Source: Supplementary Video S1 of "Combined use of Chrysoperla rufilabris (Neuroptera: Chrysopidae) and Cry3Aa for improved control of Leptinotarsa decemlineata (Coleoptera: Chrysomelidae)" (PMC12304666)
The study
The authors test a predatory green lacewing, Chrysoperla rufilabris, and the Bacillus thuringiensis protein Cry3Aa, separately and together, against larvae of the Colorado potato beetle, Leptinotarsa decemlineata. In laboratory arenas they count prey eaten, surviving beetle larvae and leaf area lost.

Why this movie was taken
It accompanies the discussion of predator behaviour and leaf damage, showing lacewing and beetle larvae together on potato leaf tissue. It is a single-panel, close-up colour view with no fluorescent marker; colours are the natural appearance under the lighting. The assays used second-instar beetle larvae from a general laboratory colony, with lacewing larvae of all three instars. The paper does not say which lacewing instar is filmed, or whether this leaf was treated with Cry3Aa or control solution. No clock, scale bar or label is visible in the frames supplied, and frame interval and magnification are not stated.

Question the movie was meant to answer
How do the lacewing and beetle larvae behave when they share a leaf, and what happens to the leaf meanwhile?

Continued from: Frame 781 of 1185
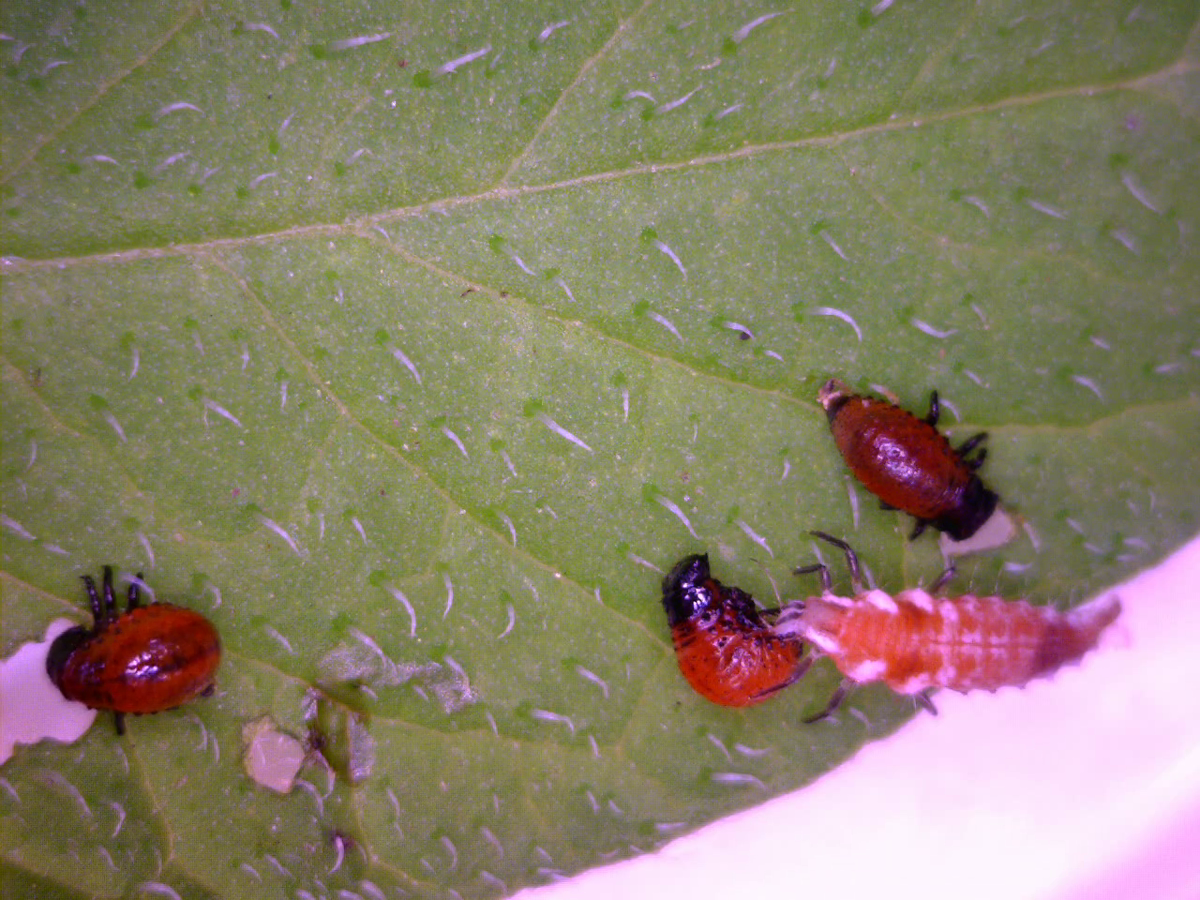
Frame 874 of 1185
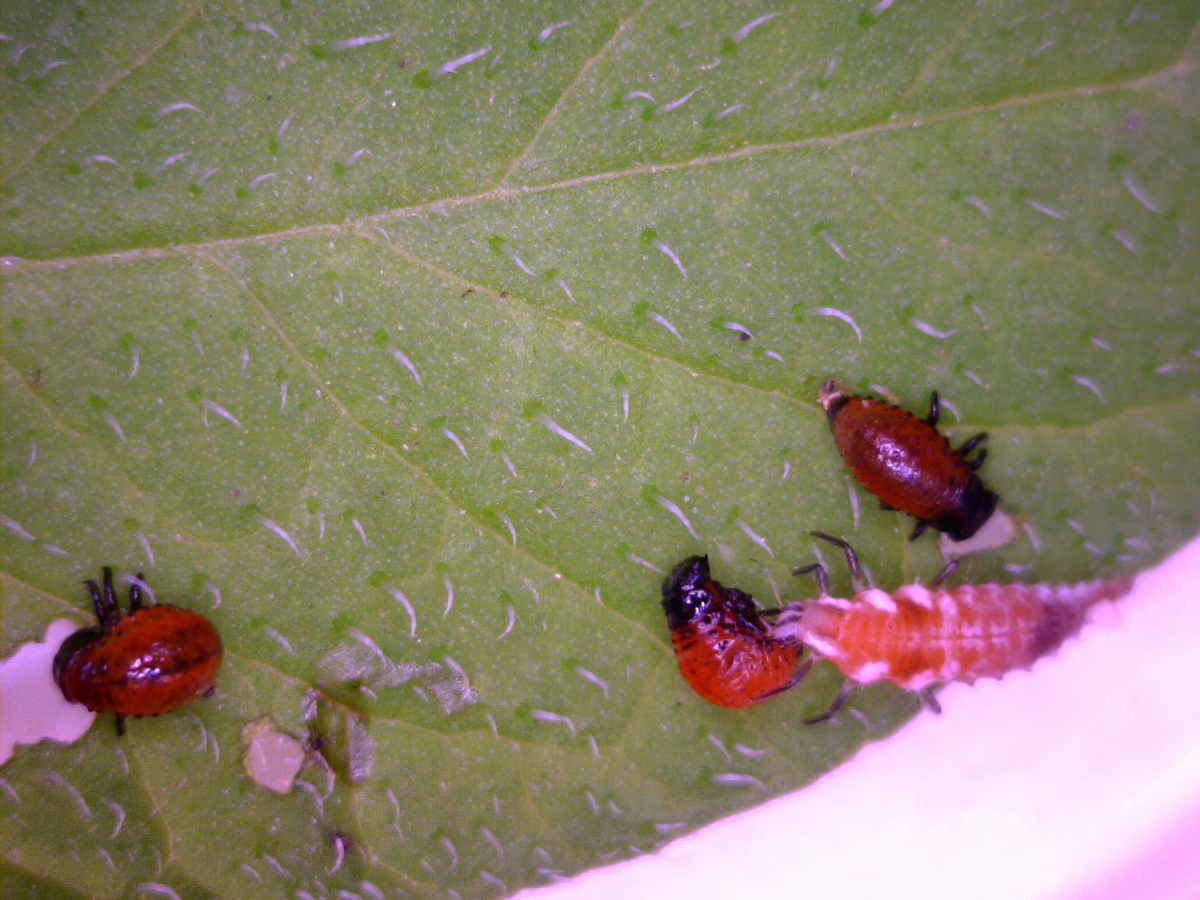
The lacewing keeps feeding while its hind body takes a new hold. Through the interval its mouthparts and feet stay in place, but from about the middle its abdominal tip, which had hung free over open space beside the blade, flexes back and forth. It then stretches backward and toward the leaf until it lies over the leaf's cut edge, lengthening and narrowing the rear segments. Muscle contraction around the fluid-filled body cavity probably telescopes these segments outward. In lacewing larvae generally, the tip serves as an extra holdfast, so the animal is probably probing for the leaf margin and gripping it to support a rear end that overhangs the blade.

The victim barely moves and does not struggle, so the predator can reposition its rear without disturbing its feeding hold. Clear prey shrinkage is still absent.

The distant beetle larva now strokes its head in a regular rhythm, about once every 20 frames, reaching up into the notch and dropping back over planted feet. Such a repeated stroke fits a larva cropping one stretch of edge bite after bite, but the exposed rim does not recede and the mandibles are hidden. The nearer larva remains still, even as the predator moves beside it.

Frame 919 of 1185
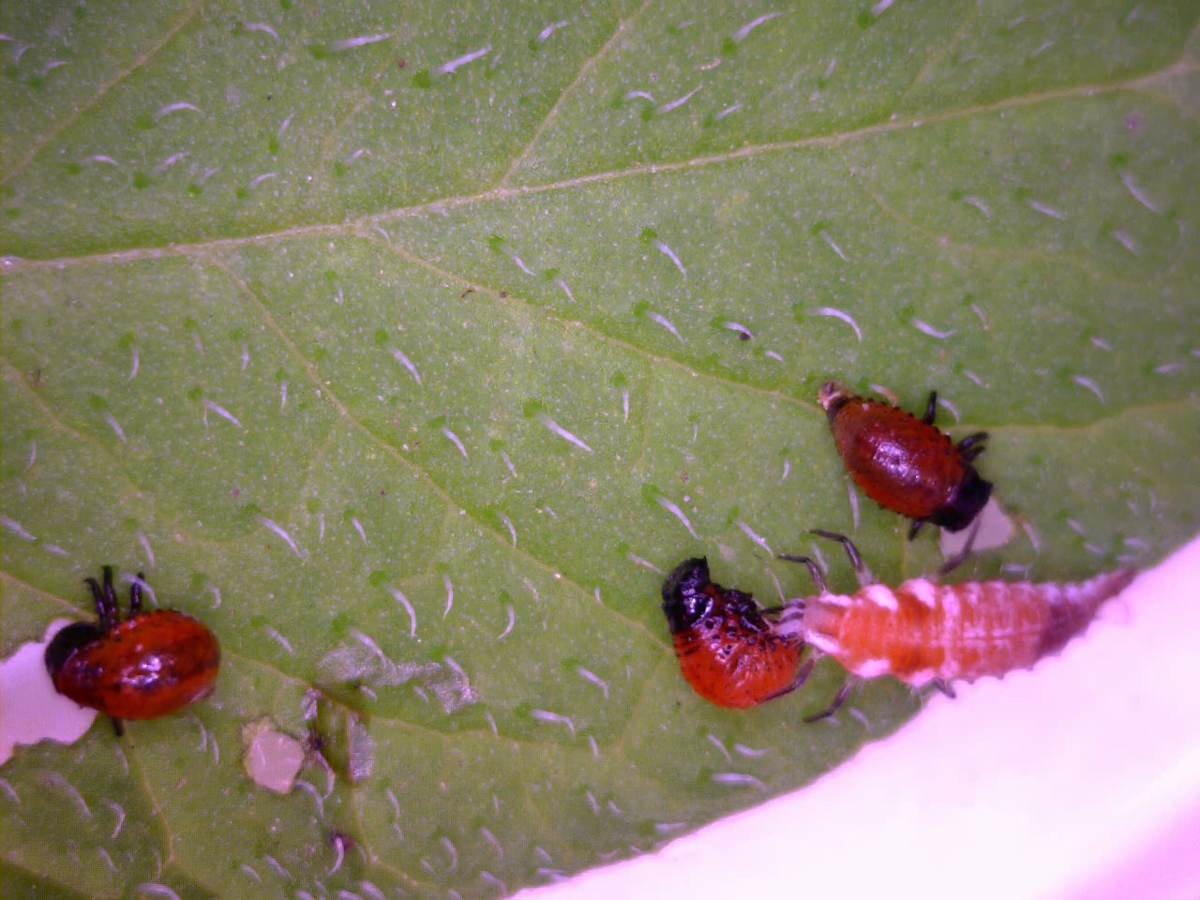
The lacewing shifts its hind legs without interrupting its meal. Its mouthparts still bridge to the same flank and its stretched abdominal tip stays over the leaf edge, but the hind leg on the neighbour's side unfolds across the leaf gap until it overlaps that larva's head, and the opposite hind leg swings near the leaf edge and resettles. Coming after the abdominal stretch, this supports a change of posture, probably to brace the rear of a body standing partly beyond the blade. The victim keeps its curl and shifts only slightly with the predator.

The nearer beetle larva moves at last: its head draws back, uncovering more of the gap, with its feet nearly in place. It is therefore neither dead nor fully immobile. The withdrawal begins at about the moment the predator's leg starts to unfold, before the leg visibly reaches the head, and continues as it arrives. A response to the approaching leg, or to movement passed through the leaf, is therefore plausible, while contact can have triggered only the later part; coincidence cannot be excluded. It still does not walk away.

The distant larva keeps up its rhythmic head strokes over the notch, without clear new leaf loss.

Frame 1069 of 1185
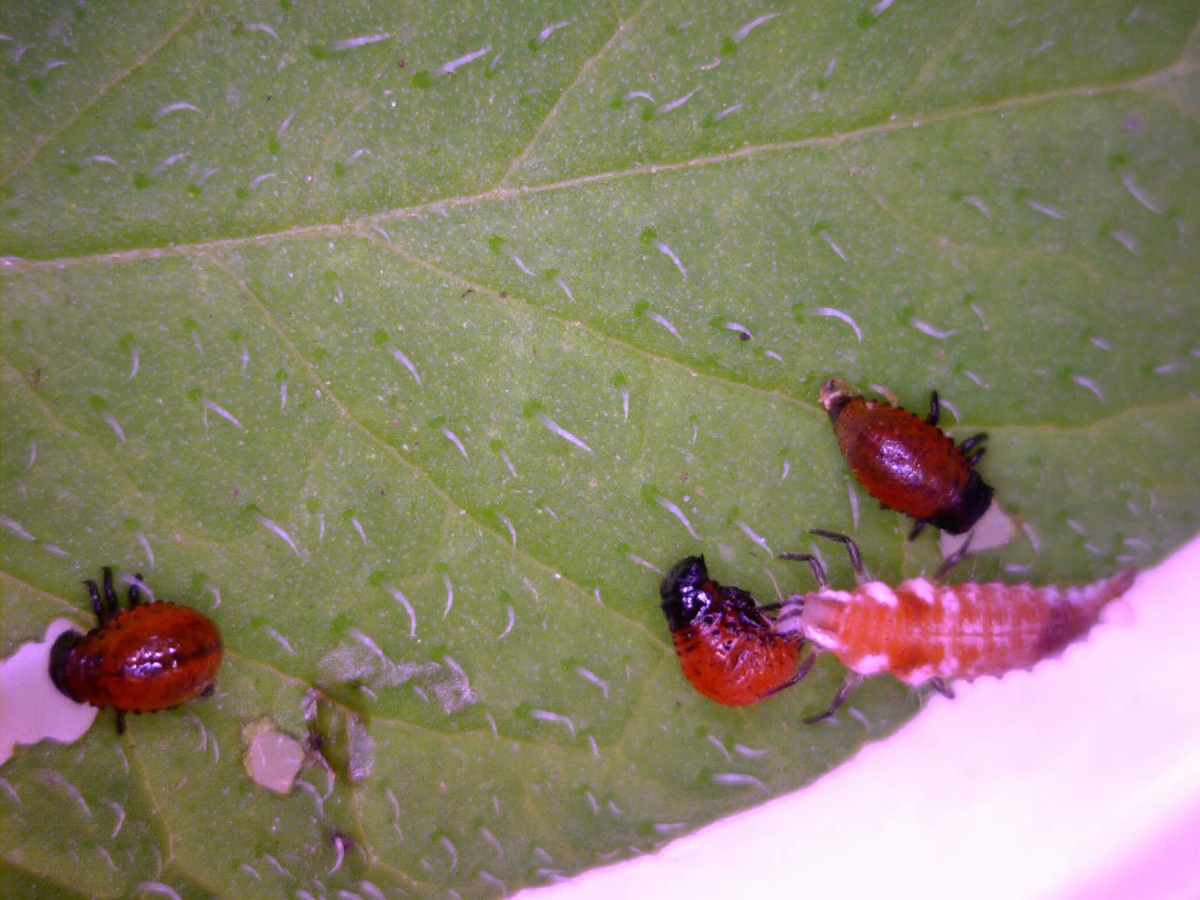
The distant beetle larva ends its run of regular strokes and works back along its cut edge from a fixed stance. After two more reaches into the notch, its body turns slightly over barely moving feet and its head swings away from the upper end toward the middle of the gap. Its abdominal tip also shows more clearly against the leaf. In leaf beetle larvae generally, this tip helps grip the surface, which would free the front end to sweep. The exposed rim of the notch stays where it was, so no further leaf loss is demonstrated here.

The lacewing keeps its mouthparts at the same flank and its abdominal tip over the leaf edge, but its hind leg beside the neighbour is not yet settled. It folds back along the leaf, stretches up beside the larva's head again and then shortens across the gap, so it looks like a leg searching for a foothold over empty space, while the tip and other legs carry the stance. The victim remains curled and passive, without measurable emptying.

The nearer larva's head shifts slightly back and forth as this leg moves and ends a little farther forward over its gap. This partial return makes the last withdrawal look less like the start of an escape, though no movement shows biting.

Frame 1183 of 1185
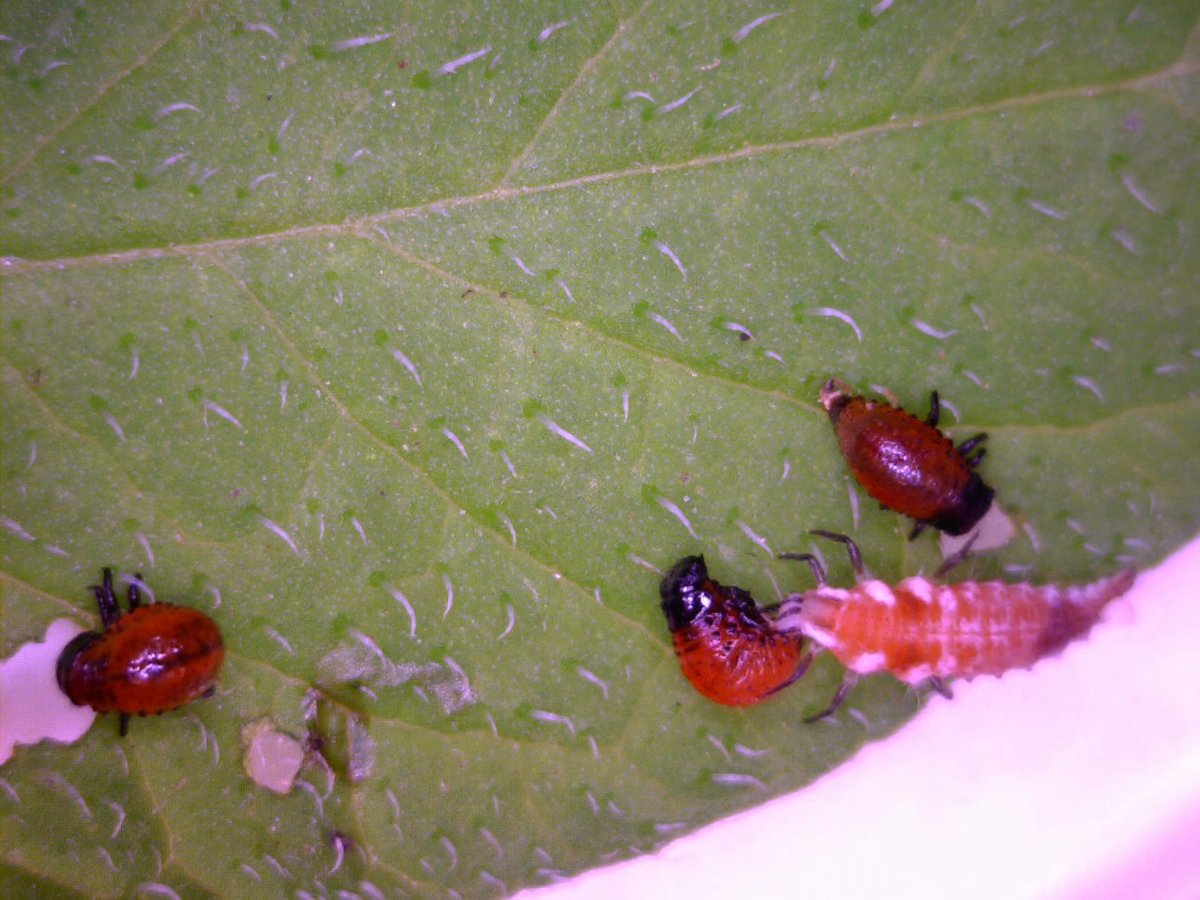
The distant beetle larva makes another feeding-like sweep along its cut edge and then quietens. Over roughly the first half of the interval, its head moves down and back from the notch while its body turns slightly over nearly fixed feet. It then largely holds that position, leaving the whole notch and its scalloped margin in view, about a fifth of the larva's body length wide. The rim already exposed does not recede. The notch nevertheless occupies some ground that was green blade at the start, so this larva has eaten during the movie, if only a little.

The lacewing keeps its mouthparts at the same flank, with small shifts of its head, and the victim stays curled without struggling or clearly shrinking. The predator's hind leg beside the neighbour swings once more, down onto the leaf and back across the gap, but the rest of its stance holds. The nearer larva stays beside the predator and an unchanged gap.

The movie thus ends with one long, unfinished meal and no flight by either free larva. While the predator is occupied with one victim, another larva can continue feeding. Cry3Aa's contribution cannot be judged from this leaf.

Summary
One lacewing larva feeds on a single beetle larva from frame 1 to 1183 without letting go. Lacewing larvae generally inject venom and saliva through sickle jaws and suck back liquefied tissue (PMC9030806), so a meal depends on sustained contact. Here long stillness (about 283 to 433, and most of 553 to 781) alternates with bouts of jaw repositioning by 133, 283, 553 and just after. In the clearest, by 283, one jaw is moved while the other seems to keep the hold. The abdominal tip stretches onto the leaf edge by 874, probably as a holdfast, and the hind legs shift from 919 on. The victim moves only when the predator does and does not clearly shrink, so death and drainage are inferred.

The distant beetle larva strokes its head along a leaf margin from planted feet through most of the movie, with a regular rhythm of about 20 frames around 781 to 919. A new notch comes into view between 283 and 703. The larva beside the predator stays still until its head draws back by 919, as the predator's hind leg unfolds toward it. Neither free larva walks away. Elapsed time is unknown because no frame interval is given.

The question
The movie answers this partly. The predator keeps to one victim throughout, and neither free larva flees, even one within about a body length (1, 283, 703, 1183). The distant larva does eat: part of its notch lies where green blade was visible at the start. Most of the notch had been under its head, so the amount is small and uncertain. The nearer larva's gap does not grow. The capture precedes the movie and the meal does not end in it. With no known treatment or comparison leaf, the movie cannot show a Cry3Aa effect or net leaf protection.

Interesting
The predator's jaw repositioning (283, 553) could mark moves between drained and undrained tissue. I am sure of the movements, less of their purpose. The victim's passivity also needs explaining, because head extract of the related Chrysoperla carnea did not paralyse injected flies (PMC11319779); digestion damage is a possible alternative to fast venom. Side-view filming from first bite, with weighing of interrupted meals, could test both.

The nearer larva barely moves and has pale material at its abdominal tip throughout (1 to 1183). It could be frass, shed skin or an everted anal holdfast, and the stillness could reflect moulting, illness or freezing near a predator. Its one clear withdrawal, by 919, starts as the predator's leg begins to unfold and before visible contact, so it may sense movement nearby. I am sure of the observations but not of any link. Tracking similar larvae with and without predators, on treated and control leaves, would separate these.

The lacewing's abdomen shares the beetles' strong body tint from frame 1. Swallowed prey pigment showing through the body wall could explain this, but so could the predator's own pigment. This is a guess. Siblings reared on pale prey, then switched to beetles, with pigment analysis of the gut, would test it.

